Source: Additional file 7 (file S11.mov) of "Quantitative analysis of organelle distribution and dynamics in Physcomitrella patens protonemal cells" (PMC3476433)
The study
The authors image chloroplasts, peroxisomes, Golgi dictyosomes and mitochondria in living protonemal filaments of the moss Physcomitrella patens, which grow at their tips, and measure where these organelles lie and how they move.

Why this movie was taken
It belongs to the motility part, which films the tip of growing caulonemata (one of the two protonemal cell types). Red is chlorophyll autofluorescence, which marks chloroplasts without any added tag; the cell outline is not labelled. No drug treatment is described, and the exact moss line is not stated. Single panel; each frame is a maximal projection of 17 confocal slices 1 µm apart, taken every 5 s; the printed clock runs from 0 to 255 s. Scale bar 5 µm.

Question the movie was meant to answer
Do chloroplasts near the tip of a growing caulonemal cell change position over a few minutes, and if so, how fast and how directed is the movement?

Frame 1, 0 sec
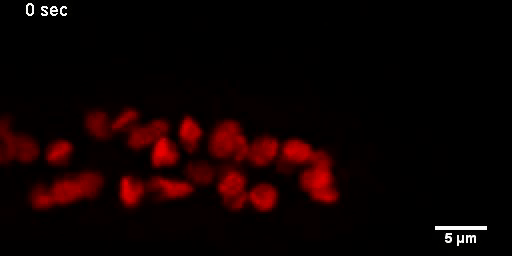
This is the tip of a caulonemal filament, whose apical cell elongates by adding membrane and wall at its dome. In moss protonemata, actin and microtubules organise this growth and also position the chloroplasts, with actin- and microtubule-based systems both able to move them. Tip-growing cells generally reserve the extreme apex for secretory vesicles, with larger organelles held behind it. The experiment asks whether chloroplasts near the tip hold station, wander, or travel in a consistent direction. From other work, caulonemata extend roughly 20-30 µm per hour, so the cell might gain only about 2 µm during this movie; faster chloroplast movement would need more than keeping pace with growth.

At the start, some twenty chloroplasts, mostly 2-3 µm across, lie along the cell in two loose files with few between them, probably because they sit in cortical cytoplasm around a vacuole or other central contents. Some are rounded and others angular or spindle-like, which may reflect tilt, deformation or both. The leading cluster ends abruptly, and the chlorophyll-free region ahead probably includes the apical cytoplasm, though without a labelled outline its length is unknown. Projection flattens depth, so overlapping chloroplasts need not touch. Movement cannot yet be judged.

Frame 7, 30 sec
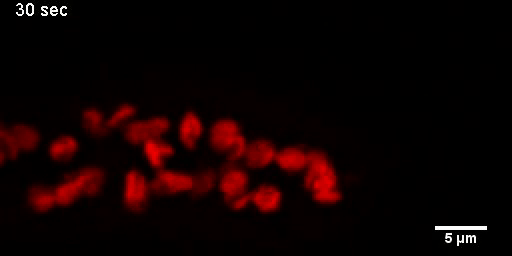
The chloroplasts are jostling individually while their overall arrangement holds. Most shift by less than 1 µm in 30 s, in mixed directions: the isolated one in the rear of the upper file edges tipward, the one just behind the leading cluster slips about 0.8 µm inward, and a dim one between the files settles toward the lower file. Neighbours moving differently argues against the cell simply carrying them forward as a block. The leading cluster makes no clear advance beyond frame-to-frame jitter, and expected growth, roughly 0.2 µm, would be hard to detect.

Reorientation is as evident as travel. In the lower rear group, a chloroplast swings to a steeper angle by 10 s, opening a gap that has largely closed by 30 s; a bright central one becomes notched, through tilt, deformation or overlap. Such short, reversible motion probably reflects cytoskeletal anchorage with intermittent tugging or cytoplasmic jostling, not sustained motor transport, though chlorophyll alone cannot separate these.

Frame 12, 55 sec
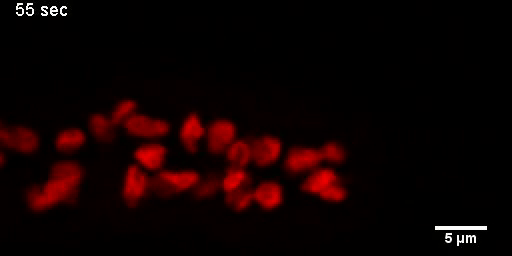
Some chloroplasts now move in a consistent direction, and in opposite directions within the same cell. In the lower rear group, the chloroplast nearest the tip slides about 2 µm away from it in 25 s, fastest in the first 10 s, and ends overlapping its neighbours. Meanwhile the isolated one in the upper file continues tipward by about 0.7 µm and shifts outward, toward the flank, by about as much. This weakens my earlier view that all motion was short and reversible. Opposed travel points to local pulling along cytoskeletal tracks, or to local cytoplasmic currents, rather than bulk flow or growth; chlorophyll cannot say whether actin or microtubules are involved.

At the front, the upper chloroplasts advance about 0.8-1.3 µm, several times the growth expected, and by 45 s the leading cluster has opened into two pairs. The lower round chloroplast just behind barely moves, so whole-cell drift is unlikely. The notched central chloroplast becomes compact while shifting slightly rearward, favouring rotation or lost overlap over a fixed notch.

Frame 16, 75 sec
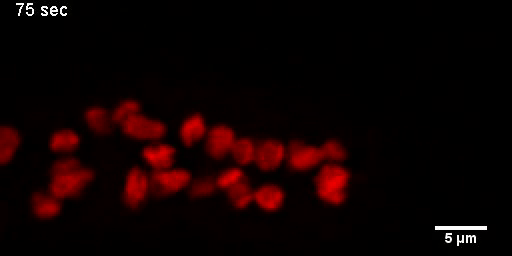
Chloroplasts keep making short directed moves, but the front of the population hardly advances. In the lower leading pair, the rear chloroplast moves about 1 µm tipward in 20 s until it overlaps its nearly stationary partner, while the upper leading pair holds position. The earlier advance at the front therefore looks like a brief step, perhaps limited by anchorage or by the apical cytoplasm ahead.

Farther back, directions remain mixed and can reverse. The isolated upper chloroplast slips back about 0.5 µm after its tipward run, whereas the bright central one now moves about 0.9 µm tipward as lower-file neighbours slide rearward. The rearmost upper chloroplast holds until 60 s and then runs away from the tip, covering about 1.7 µm in 15 s, roughly 7 µm/min, the fastest sustained run so far. In the lower rear group, one chloroplast separates at the back and a pointed end emerges tipward, through sliding, tilt or deformation. Local tugging with intermittent anchorage fits this best; local currents remain possible.

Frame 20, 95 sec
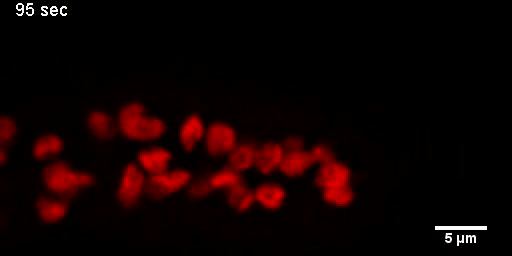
The front of the population is being rearranged without advancing as a block. The upper leading pair retreats about 0.8-1 µm from the tip in 20 s, undoing much of its earlier step, while the lower pair, previously overlapped, opens across the cell as its outer member edges about 0.5 µm tipward. The round chloroplast just behind barely moves, so drift or growth cannot explain these opposed shifts.

The rear upper chloroplast moves about 1.6 µm rearward, but in steps: it pauses, and most of the distance comes in the last 5 s. Stop-and-go travel fits intermittent pulling against anchorage better than a steady current. The bright central chloroplast also reverses, slipping rearward about 0.5 µm.

In the lower rear group, the pointed end holds still while the body beside it recedes about 0.6 µm, exposing a longer taper. It carries chlorophyll, so it is not a stromule, which lacks thylakoids; it is probably a stretched chloroplast or a second one seen edge-on.

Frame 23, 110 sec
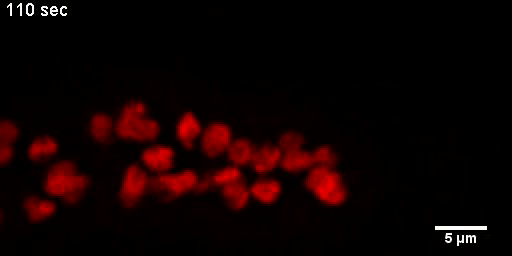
The front chloroplasts now slip away from the tip, so the leading edge retreats while others farther back approach it. In the lower leading pair, the inner member recedes about 1.3 µm and the outer one about 0.8 µm, until they overlap again. Several chloroplasts just behind, in both files, shift rearward by about 0.3-0.5 µm, including the lower round one that had barely moved. Meanwhile the bright central chloroplast and a lower-file neighbour edge tipward by 0.3-0.8 µm, which argues against whole-cell drift. Neighbours moving together at the front could share a cytoskeletal network or a local current, so anchorage there holds only loosely.

In the lower rear group, the lowest chloroplast travels about 1.2 µm rearward, over half of it between 100 and 105 s, another stop-and-go step. The pointed end beside it shortens into a broad lobe, fitting a second chloroplast turning toward face-on, though relaxation of a stretched one remains possible.

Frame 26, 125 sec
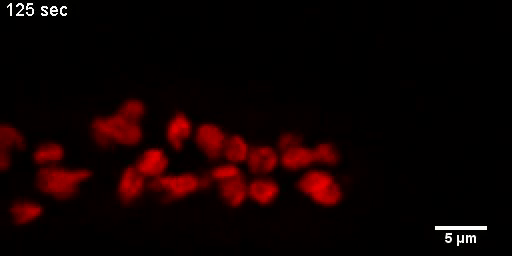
Rearward movement now dominates the upper file, and the chloroplasts there slip past one another. In its rear cluster, an inner chloroplast slides about 1.6 µm away from the tip, mostly between 115 and 120 s, while the outer member it overlapped and the one behind stay nearly in place. The moving chloroplast therefore ends against its rear neighbour. The next ones toward the tip recede progressively less, about 1 µm falling to 0.4 µm, and the upper leading pair holds. Local pulling or a current strongest toward the rear could produce this gradient. A rear chloroplast between the files moves about 0.6 µm tipward, arguing against whole-cell drift.

The lowest rear chloroplast recedes another 1.3 µm, again mostly after 115 s. Beside it, the broad lobe narrows back into a point whose end advances slightly as the body recedes about 0.8 µm. This repeat weakens my lean toward a second chloroplast turning face-on; reversible stretching from an anchored end is at least as plausible.

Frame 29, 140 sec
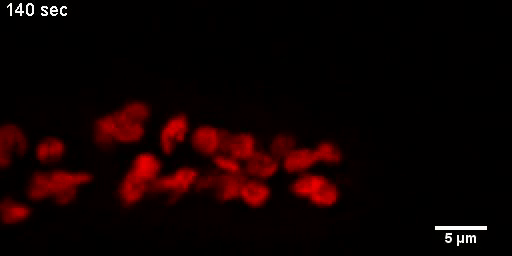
The upper file's rearward slide slows to a creep, and rearward steps now prevail in the lower file. In the upper file only two members still ease back, by about 0.2-0.5 µm, while the leading pair edges slightly tipward, again excluding whole-cell drift. The lower file's round chloroplast behind the leading pair recedes about 0.8 µm and the lowest rear one about 1 µm, both mainly between 130 and 135 s. The bright central chloroplast and the inner member of the lower leading pair also slip back by about 0.7 µm. Shared timing at distant places could mean a common network or current, or coincidence.

Chloroplasts also move across the cell: the slim one at the inner edge of the lower file shifts about 0.8 µm toward the upper file and tilts, sliding off its neighbour, so it is probably a separate chloroplast seen edge-on. In the upper file, two neighbours part, uncovering a dimmer body.

In the lower rear group, a cleft appears at 130 s as the back part recedes and the pointed end holds. The group now spans about 6 µm, so at least two overlapping chloroplasts seem likelier than one stretched from an anchored end.

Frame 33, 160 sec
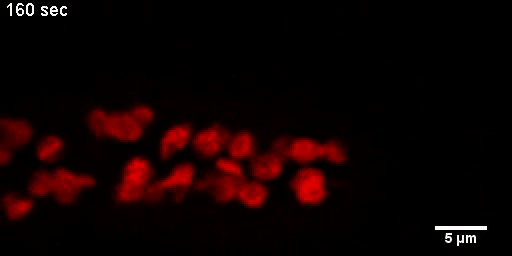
The two leading pairs now move in opposite directions, so the foremost chloroplasts are positioned separately on the two sides of the cell. In the lower pair, the tip-side edge retreats about 1.2 µm, fairly steadily until 155 s, while the inner member edges toward the midline, leaving the two stacked across the cell. The upper pair steps about 0.5-0.7 µm tipward by 150 s and then holds, while its rear member swings outward. Neither drift nor growth explains this; separate tracks or anchors, or a local circulating current, could.

Behind them, much of the motion is pivoting. In the mid lower file, the inner chloroplast of the steep pair slips about 0.9 µm rearward while the outer holds, as if one side were tethered. The rearmost and lowest chloroplasts creep tipward by about 0.5 µm after 150 s, reversing earlier rearward runs. The upper rear cluster spreads into three lobes, and the pointed lower group also becomes lobed, strengthening the case for several overlapping chloroplasts.

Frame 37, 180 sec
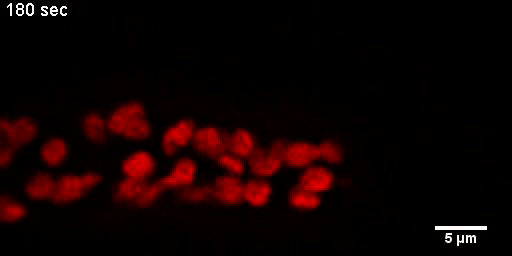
The two lower leading chloroplasts now slide in opposite directions, so control of position acts on individual chloroplasts rather than on each side of the cell as a unit. A cleft appears between them by 165 s. The inner one then shifts about 0.6 µm tipward, while the outer one slips back and outward by about 0.5 µm. This is separation of chloroplasts already seen as two, not division. Local pulling or anchorage explains such shear more easily than one broad current. The upper leading pair recedes only about 0.3 µm, late, so the front still gains no ground.

Other groups also loosen: the rear member of the upper rear cluster pulls clear, while its two companions overlap again. In the mid lower file, the steep pair opens as its inner member moves toward the midline. The lowest rear chloroplast returns rearward by 170 s and stops, whereas the pointed end beside it advances about 0.6 µm; the renewed notch behind that tapered body further favours separate chloroplasts.

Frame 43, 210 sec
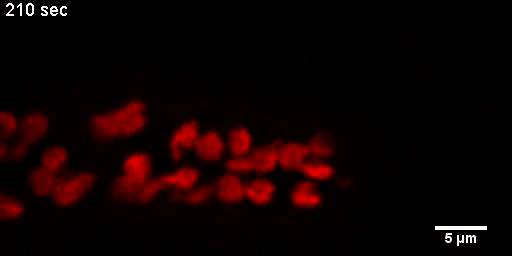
The front loses more ground while chloroplasts near the rear travel tipward, so the population is still being reshuffled rather than carried by growth. The upper leading pair recedes about 0.8 µm. The round lower-file chloroplasts behind it shift slightly tipward, excluding drift, while the rearmost upper chloroplast creeps tipward by about 1.3 µm over the whole interval, reversing its earlier run. The straggler of the upper rear cluster rejoins its companions.

Reorientation is clear too. The slim inner chloroplast swings parallel to the cell axis by 195 s and slides tipward against its neighbour. After 200 s the inner member of the lower leading pair narrows and moves toward the midline as a lobe appears on the outer one; tilting of both is likely, but a previously hidden third chloroplast is possible.

In the lower rear group, a gap opens around 200 s between the tapered body and its rear neighbour, firmly supporting separate chloroplasts. The taper then shortens, so tilt or shape change is also involved. Local tugging at individual chloroplasts remains the best guess.

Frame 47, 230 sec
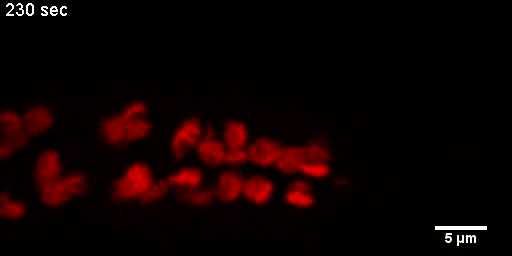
Much of the motion now runs across the cell, so chloroplasts trade places between flank and midline without net advance. The bright central chloroplast moves about 1.1 µm toward the lower flank, mostly between 215 and 225 s, and settles over its dimmer companions. In the upper file, a round chloroplast slips about 0.5 µm inward while the slim one tipward of it moves outward by about 0.7 µm, bringing them together. The round one uncovers a dim, narrow chlorophyll-bearing body on its outer side, probably a hidden chloroplast or one seen edge-on.

The largest steps cluster at 215-220 s but point in different directions: the upper rear cluster shifts about 0.6 µm tipward as the tapered lower chloroplast slips rearward and closes its gap. Drift cannot do this. A rearranged common network or local flow could, although coincidence remains possible. The outer lower leading chloroplast recedes another 0.6 µm more gradually, so the front still gains nothing.

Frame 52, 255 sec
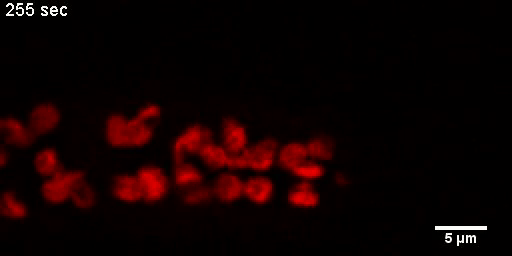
Chloroplasts keep stepping independently to the end, several of them tipward behind a front that is still being reshuffled. The bright central chloroplast runs about 1.4 µm tipward, fastest in the final 10-15 s, until its dimmer companion no longer shows as a separate taper. In the upper rear cluster, the slim member's free end swings about 1.3 µm tipward, mostly after 245 s, while the cluster's body shifts less, as expected if one end is pulled or freed. At the front, the inner bright chloroplast recedes about 0.8 µm as an upper neighbour edges tipward and outward, again excluding drift. A small, dim chlorophyll-bearing body ahead of them brightens until 245 s and stays in view as they fall back, probably a small plastid rising into the imaged depth.

In the lower rear group, the tapered body opens into a dim rounded outline, so tilting explains much of its changing shape. The hooked tail of an upper chloroplast fills in toward the lower file from 235 s, until a thin limb links the files at 255 s; stretching, tilt and overlap all remain possible.

Over the movie, chloroplasts move in short, reversible, micrometre-scale steps without sustained tipward transport. Intermittent cytoskeletal pulling against loose anchorage is the likeliest cause, though this label cannot show it.

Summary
In this caulonemal tip, individual chloroplasts move separately within a loosely maintained arrangement of two files, with a nearly chlorophyll-free zone ahead. In other work, this moss uses both actin and microtubules to move chloroplasts [PMC4853393], and actin cages surround them [PMC2684639]; neither is labelled here.

Until about 30 s the chloroplasts mostly jostled and reoriented. By 55 s some travelled 1-2 µm in opposite directions, and the front stepped tipward, reaching about 1.3 µm ahead of its start at 85-95 s. The upper leading pair retreated by 95 s and the lower pair by 110 s, so the front was back at its starting level by 120-130 s. Rearward motion dominated the upper file at 110-125 s and parts of the lower file at 125-140 s. The upper pair re-advanced until 150 s while the lower pair kept receding, and from 160 to 180 s the lower leading chloroplasts slid against each other. Later, rear chloroplasts crept tipward, others crossed the cell, and the bright central one reversed tipward by 255 s.

The main front ended about 1 µm behind its start, and about 2 µm behind on its lower side, although published growth rates predict roughly 1.5-2 µm of extension. The paper's peroxisome movie, probably of the same cell at the same time, shows a faint dome about 10 µm ahead of the front; any advance of it is under about 1 µm and poorly resolved. Intermittent pulling against loose anchorage is probable; local currents remain possible.

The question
Partly. Chloroplasts clearly change position within minutes. Well-isolated ones typically shift about 0.2 µm per 5 s, roughly 2.5 µm/min including jitter, and directed runs cover 0.5-2 µm in 10-30 s, roughly 2-7 µm/min. The fastest steps reach about 1.1 µm in 5 s, separated by pauses. Direction is mixed and often reverses: the front advances until about 90 s, falls back, partly recovers on one side by 150 s and then retreats. Directed runs exist but are local. Between 75 and 180 s the lowest rear chloroplast moves about 3.4 µm away from the tip, near 2 µm/min on average, then largely stops. No collective tipward transport appears.

Projection hides movement in depth, overlap confuses identities, the outline is not labelled in this movie, so growth is poorly known, and this is one cell.

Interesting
1. Mobility differs between neighbours. The round lower chloroplast behind the leading pair stays within about 1.5 µm throughout and ends close to where it began, while the lowest rear one travels over 3 µm. It may be better anchored. Fairly sure of the difference, unsure of the cause; track in 3D with labelled actin and microtubules, then depolymerise each.

2. The hooked tail of an upper chloroplast fills in from 235 s until a thin limb links the two files at 255 s, and a slim chloroplast projects from the upper rear cluster. Stretching under pulling is possible, but edge-on views, overlap or movement during the stack could look the same. Low confidence; use faster 3D imaging with an envelope marker, since a stromule should lack chlorophyll.

3. A small, dim chlorophyll-bearing body lies ahead of the lower leading chloroplasts, faintly from the first half-minute, whenever they do not cover it, and clearly from about 165 s. It roughly doubles in brightness between 225 and 245 s and is left isolated as the front recedes. It lies beside, but does not coincide with, a peroxisome cluster in the companion movie, which argues against bleed-through. Fairly sure it is real and lasting, unsure of its nature: a small plastid, or the edge of one mostly out of the imaged depth. Test with a stromal marker, a labelled plasma membrane and longer recording.

